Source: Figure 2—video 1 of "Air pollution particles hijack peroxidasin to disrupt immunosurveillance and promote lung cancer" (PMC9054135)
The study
The authors expose mice to fine particulate matter from polluted air (PM1) or tobacco smoke (TSP) and study lung tissue structure, T cells and lung tumours. Part of the work puts T cells on lung slices ex vivo and films them.

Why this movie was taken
It is the native-tissue movie, without particle exposure, in a set whose other movies use slices from PM1- or TSP-exposed lungs. Jurkat T cells (a human T cell line) were stained with Calcein-AM (green, a dye retained in live cells) and added at one side of a 50 µm frozen section of mouse lung. After 1 h at 37°C, unattached cells were washed off and the chemokine IP-10 (5 µg/mL) was added on the other side. The tissue itself is not labelled. Single panel, Leica SP5 confocal. The methods state one image every 3 min for 1 h, but the file has about 33 distinct images among 319 frames, so its exact timing is unsure. No clock or scale bar is seen in the first and last frames.

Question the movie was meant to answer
How, if at all, do T cells move in a slice of unexposed lung over the recording?

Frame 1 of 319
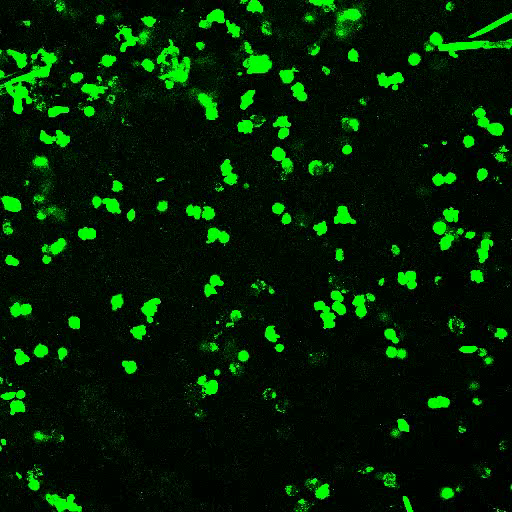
Human Jurkat T cells have settled on a thin slice of mouse lung, and the experiment asks whether they can crawl through it. Because the slice was frozen, its own cells are probably dead, so what the T cells meet is mostly a scaffold of collagen, elastin and basement membrane around collapsed or open airspaces. In other tissues, T cells crawl by pushing actin-rich protrusions forward and contracting the rear with myosin, squeezing through matrix gaps. IP-10 (CXCL10) acts through CXCR3 to polarise this machinery up a gradient, but Jurkat cells may carry little of it: in one study only 2% of vector-control Jurkats stained for CXCR3 (PMC514893). The gradient itself is not visible here.

At the start, the attached T cells are spread across the section as singles, pairs and small clumps. They are densest along one side of the field and sparsest along the opposite side, without a sharp front; this may reflect where they were added. Most retain calcein strongly, which requires esterase activity and an intact membrane, so they are probably alive. Many are compact and round, while others are elongated or lobed; some of the lobed outlines may be touching cells rather than protrusions. A minority hold faint, patchy dye, suggesting leaky, dying or deeper cells. The long, straight strands, some of them in the dense clusters, are too large for T cells and may be matrix or foreign fibres. One frame cannot show who is migrating.

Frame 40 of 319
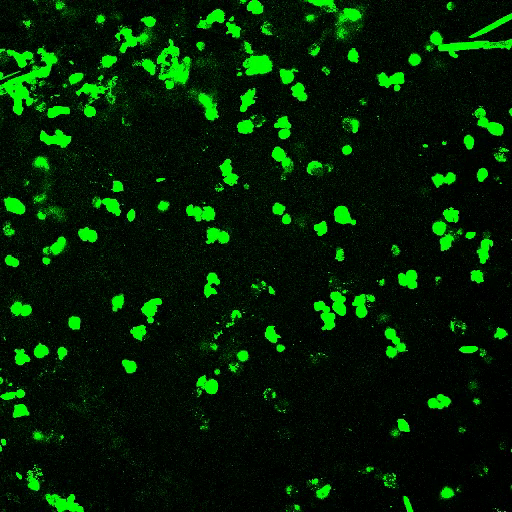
The T cells are changing shape while mostly staying where they attached, so over this interval they look more like anchored, probing cells than migrating ones. Nearly every single cell and clump keeps its position relative to its neighbours and the straight strands. A few shift by less than a cell width: two near the edge of the imaged field creep slightly, and a cell in a small group moves up against its partner. No shared direction appears, so there is no sign yet of a response to IP-10.

The clearest remodelling is a lobed cell or clump that rounds up, keeping a small projection, while a compact pair separates into distinct lobes and two neighbours close their gap. Changing actin protrusion and myosin tension probably drive this, with adhesions to matrix or other cells limiting net travel, though cells shifting in depth could look similar. Several weakly stained cells dim further, and one small round cell loses most of its signal in a single step. The strands do not dim over the same images, so bleaching is unlikely to explain this; dye leakage or sinking out of focus could.

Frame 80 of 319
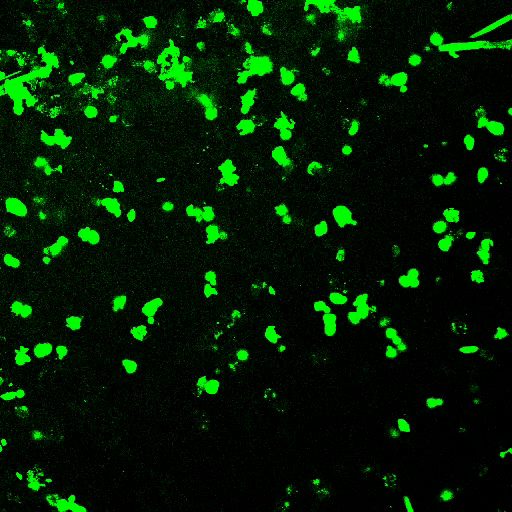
The T cells still mostly probe and rearrange in place, but a subset is now losing its calcein. An elongated cell beside the dense cluster, bright at the start, turns patchy and then fades to a few specks, and several other cells, including one member of some pairs, dim while close neighbours stay bright. This selectivity argues against bleaching as the main cause. Failing membranes probably let cytosolic dye escape, perhaps leaving some in internal compartments, although cells sinking out of the optical section could also dim.

Living cells remain active. One small group tightens into an elongated column while its neighbours regroup, and an isolated cell creeps less than its own width. A small round cell appears where none was visible, and a lobed process emerges beside another cell, probably through movement in depth or arrival from the medium. Displacements remain short and uncoordinated, so directed migration toward IP-10 is still not evident.

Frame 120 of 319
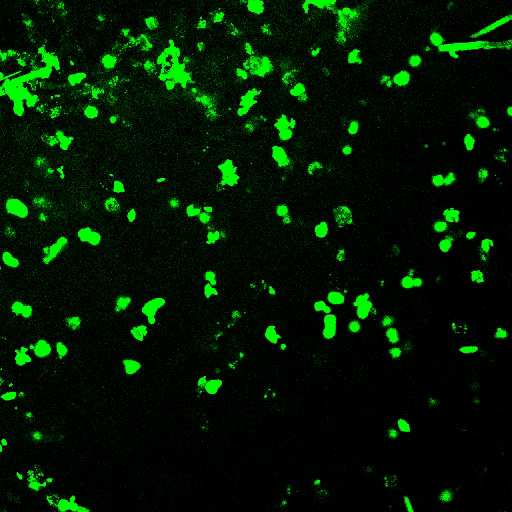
Calcein loss is spreading to more of the T cells, while survivors still reshape and make short moves. A large cell with a short process stays bright at first, then abruptly turns speckled within an almost unchanged outline, and later loses the process. A cell in the dense area and several others also turn patchy, and one member of a three-cell clump fades beside two bright partners. Because some cells keep their footprint as they dim, leakage through failing membranes now seems likelier than sinking out of focus, at least for them. The cause is unknown; ex vivo stress or laser damage are guesses.

The clearest movement is a large cell near the edge of the imaged field that shifts toward its neighbour by about its own width, draws out a thin tail, then appears as a rounded body without it. A faint speck stays where the tail tip was, as expected if myosin-driven rear retraction left an adhesion or a membrane scrap behind, though its partner's fading complicates tracking. Elsewhere, a cell separates from a clump and rounds up. Displacements remain about a cell width or less, without a common direction.

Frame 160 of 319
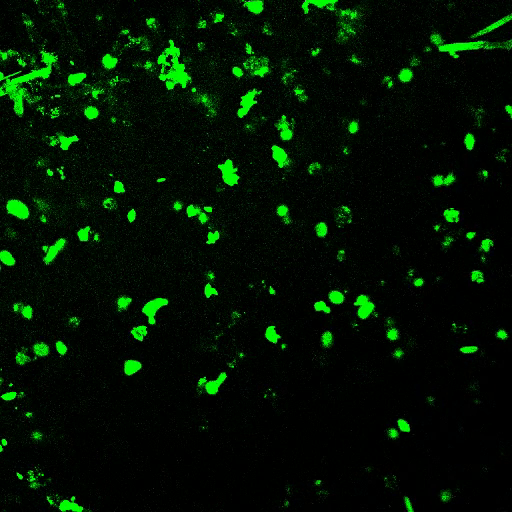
Calcein loss now outpaces movement, so the population of visible T cells is thinning in place rather than migrating away. Two neighbours in a small group collapse to faint specks early in the interval, and one member of a touching pair disappears while its smaller partner stays bright. Later, a member of another pair turns patchy in the same way, and the large cell that had travelled and retracted its tail moves only slightly further before it too fades almost completely. Such abrupt, cell-by-cell loss with residual specks at the original site fits membrane failure. Nearly complete disappearances, such as a small round cell beside a clump, could instead be detachment or sinking out of focus. Several survivors also dim gradually; the straight strands now dim slightly as well, by about a tenth, so bleaching has begun to contribute, but weakly stained cells lose about four tenths, so slow leakage probably adds to it.

Some remaining cells still remodel. Late in the interval, a cell touching a faded neighbour extends its short lobe into a blunt process about a cell diameter long while its body stays put, probably by actin-driven protrusion or cortical contraction. A clump also resolves into rounder lobes. Other shifts are under a cell width and share no direction, so there is still no visible chemotaxis.

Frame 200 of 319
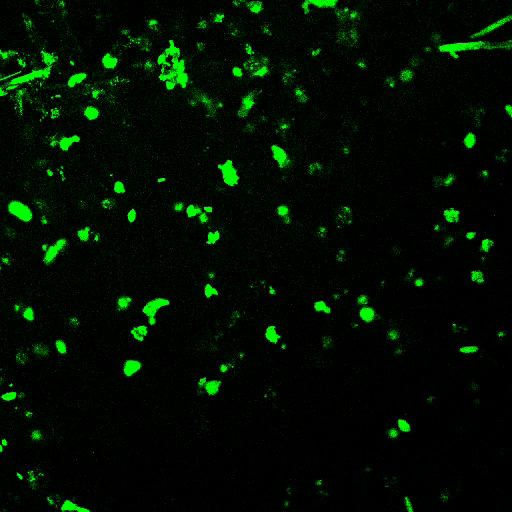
Calcein loss continues cell by cell, while the remaining T cells stay almost where they were. A large round cell stays bright and smooth, then within one late step leaves only a few specks, while the lobed cell or pair beside it keeps its dye. A cell at the edge of the imaged field and one member of a stacked pair are lost just as abruptly, fitting sudden membrane failure. Another isolated cell vanishes with almost no residue, so detachment or sinking out of focus is equally possible there. The column formed earlier and a separate pair only dim, suggesting slower leakage or sinking, with some bleaching.

The blunt process described in the last note does not lead its cell forward: its tip becomes a separate small body and the parent then rounds and dims. That body moves slightly farther off, by less than its own width, while it shrinks and fades. It was probably a shed fragment, or a small adjoining cell pulling away, rather than a migratory protrusion; a bleb that retracts into its parent is less likely. In a nearby clump, one cell rounds up as its partner fades. There is still no shared movement that would indicate chemotaxis.

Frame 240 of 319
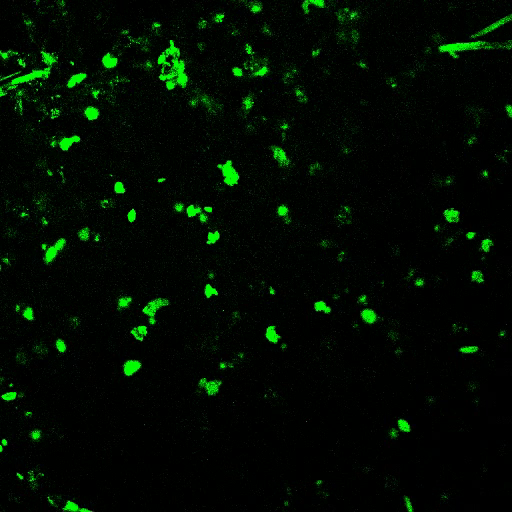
The T cells are now almost static, and the main process is continued loss of calcein, in two forms. A large oval cell near the edge of the imaged field stays bright at first, then is reduced within one step to a few specks where it sat. A smaller isolated cell on the far side drops in the same step to a dim, patchy body, which then dwindles. This abrupt loss again fits sudden membrane failure, although detachment could leave similar debris. By contrast, a crescent-shaped cell or clump dims progressively while holding its outline, a central elongated cell turns patchy, and a large round cell near one strand fades evenly until it is almost gone. The strands stay in place and sharp but dim by about a tenth, while weakly stained cells lose about a quarter, so bleaching explains part of the slow fading and leakage, or single cells sinking, probably the rest.

One large round cell shifts only a fraction of its width beside a fading partner. The dim remnant of a cell that lost its dye earlier shifts by a little less than a cell diameter, which probably means passive drift of a loosened cell rather than crawling. Most survivors no longer visibly extend or retract processes, perhaps reflecting declining health. The population still shows no collective movement toward IP-10.

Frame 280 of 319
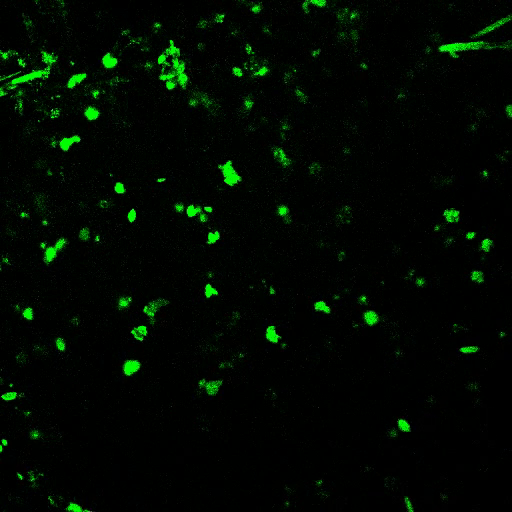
The bright T cells are now almost stationary, and the main change is slow calcein fading. No brightly stained cell is abruptly lost over this interval, unlike in the previous ones, so the cells most prone to sudden membrane failure may already be gone.

Fading is strongest in cells that were already compromised. The crescent-shaped cell or clump loses dye mainly along its outer arm without changing position, and several faint, patchy cells nearly disappear. Weak cells lose about a quarter of their signal while the inert strands lose about an eighth, fitting continued leakage on top of field-wide bleaching. Slighter dimming of some otherwise intact cells, including one member of an elongated pair, needs no more than that bleaching.

The largest displacements belong to two dim remnants, which each shift by about a cell diameter but in opposite directions. Cells that have lost most of their dye probably drift passively as their grip on the tissue weakens, although different cells changing depth could look alike. Among bright cells, residual shape change is minor: a large cell loses its pointed end and becomes rounder, and a two-lobed cell or pair becomes less sharply divided, perhaps through weak cortical tension. A round cell shifts by only a small fraction of its width. Bright cells therefore keep their dye but not their earlier activity, and none travels in a way that suggests a response to IP-10.

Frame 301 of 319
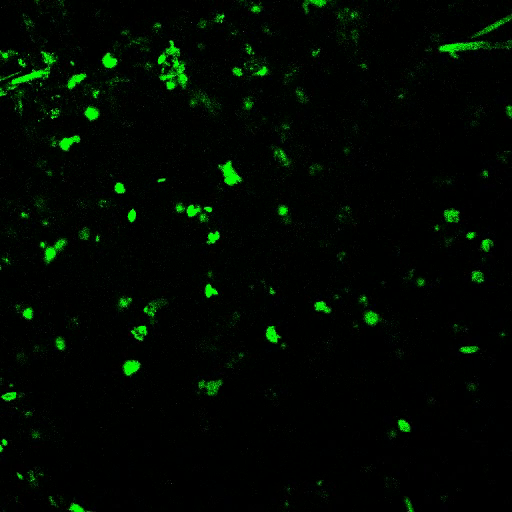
The T cells stay where they are, and the only consistent change is a little more calcein fading, most clearly in cells that were already weak. The crescent-shaped cell or clump loses more dye along its outer arm, and several faint, patchy cells sink closer to background with hardly any movement, which fits continued slow leakage with some bleaching, since the inert strands dim slightly too. No bright cell is abruptly lost, extending the pause in sudden membrane failure, though only one new image covers this interval.

The bright survivors, including the large angular cell or clump near the centre and the small group below it, keep their positions and nearly their outlines. Retained dye suggests largely intact membranes, but not that these cells can still crawl. Their stillness could reflect firm adhesion, poor health or little CXCR3 signalling, and this movie cannot separate these. It also means that this late immobility alone does not show that native lung matrix blocks T cells. No movement toward IP-10 is visible.

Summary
Living T cells on native lung matrix can remodel with actin and myosin while adhesion limits their travel, and calcein reports which ones keep intact membranes. Because the file's timing is unsure, I use frame numbers; the picture changes about every 20 frames, giving 16 distinct images.

At frame 1, mostly bright Jurkat cells are scattered across the section as singles and clumps. From frames 1 to 160, many round up, lengthen, separate or close gaps, but nearly all stay within about a cell width of where they attached. Meanwhile, calcein loss spreads: clear in a subset by frame 80, it dominates by frame 160 and continues abruptly in single cells until about frame 220. Residual specks at the original site and bright neighbours beside lost cells make membrane failure likely, with detachment or sinking contributing. Inert strands dim only slowly, after about frame 80 and without losing sharpness, while weak cells fade two to three times faster over most later intervals; bleaching therefore explains part of the slow fading, and leakage or sinking probably the rest. From frames 240 to 301, the bright survivors barely move and fading continues, most strongly in weak cells. The visible population therefore thins in place rather than moving away.

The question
The movie answers this partly. Over the recording, the T cells mainly change shape in place or make short local shifts without a shared direction; the tiny average shift is close to the drift of the whole field. Two cells travel farthest. A small isolated cell moves between frames 1 and 160 by about 1.3 of its own diameters toward a nearby group, then almost stops. A large cell near the field's edge draws in a tail and shifts by about one and a half typical cell diameters between frames 80 and 140, then loses its dye. Frames 1, 80 and 160 show the active phase; frames 240 and 301 show near-arrest.

The movie shows neither sustained migration nor visible chemotaxis. Resident CD8 T cells in fresh human lung-tumour slices move at a median of about 3 to 6.5 µm per minute (PMC4600956), roughly a cell diameter or more in 3 minutes; here a typical cell shifts less than a twentieth of its diameter per image. It cannot say why, because the IP-10 gradient, CXCR3 levels and direction of the source are unseen and many cells lose dye. Movement in depth is also untracked.

The exposed-slice movies help with scale. Over the first seven images, the tenth of cells that moved most had shifted by at least about 0.4 of a diameter here, against about 0.2 with PM1 and 0.3 with TSP. T cells on native lung were thus somewhat more active, though shape change in clumps inflates this and there is one movie per condition. Calcein also fades strongly in a PM1-slice movie as long as this one, so dye loss is not special to native lung.

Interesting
1. Some cells appear to enlarge and smooth before losing dye. A lobed cell right of centre grows by about a quarter by frame 80 and is speckled by frame 120; an oval cell near one edge grows by about a third before it is lost at frame 220. This could mean swelling before lysis, or spreading. A third cell enlarges similarly yet keeps its dye to frame 301, so enlargement does not always precede loss. Confidence is low to moderate, since saturated signal distorts size. Test with unsaturated z-stacks, propidium iodide and annexin V, varying laser dose and osmolarity.

2. Many lost cells leave dim, speckled remnants, some within the old outline to frame 301, while a few drift by about a cell diameter after frame 200. Some calcein may be held in organelles or apoptotic fragments after cytosolic dye escapes, and drifting remnants may have lost their grip. The remnants are clear, but their identity is uncertain. Test with lysosomal, mitochondrial and membrane dyes.

3. The isolated cell that travelled stopped beside a group. This could be cell-cell adhesion, local attraction or chance. Confidence in the movement is moderate, but low in its cause. Test by tracking many cells at varied density, with LFA-1 or CXCR3 blocked and without IP-10.

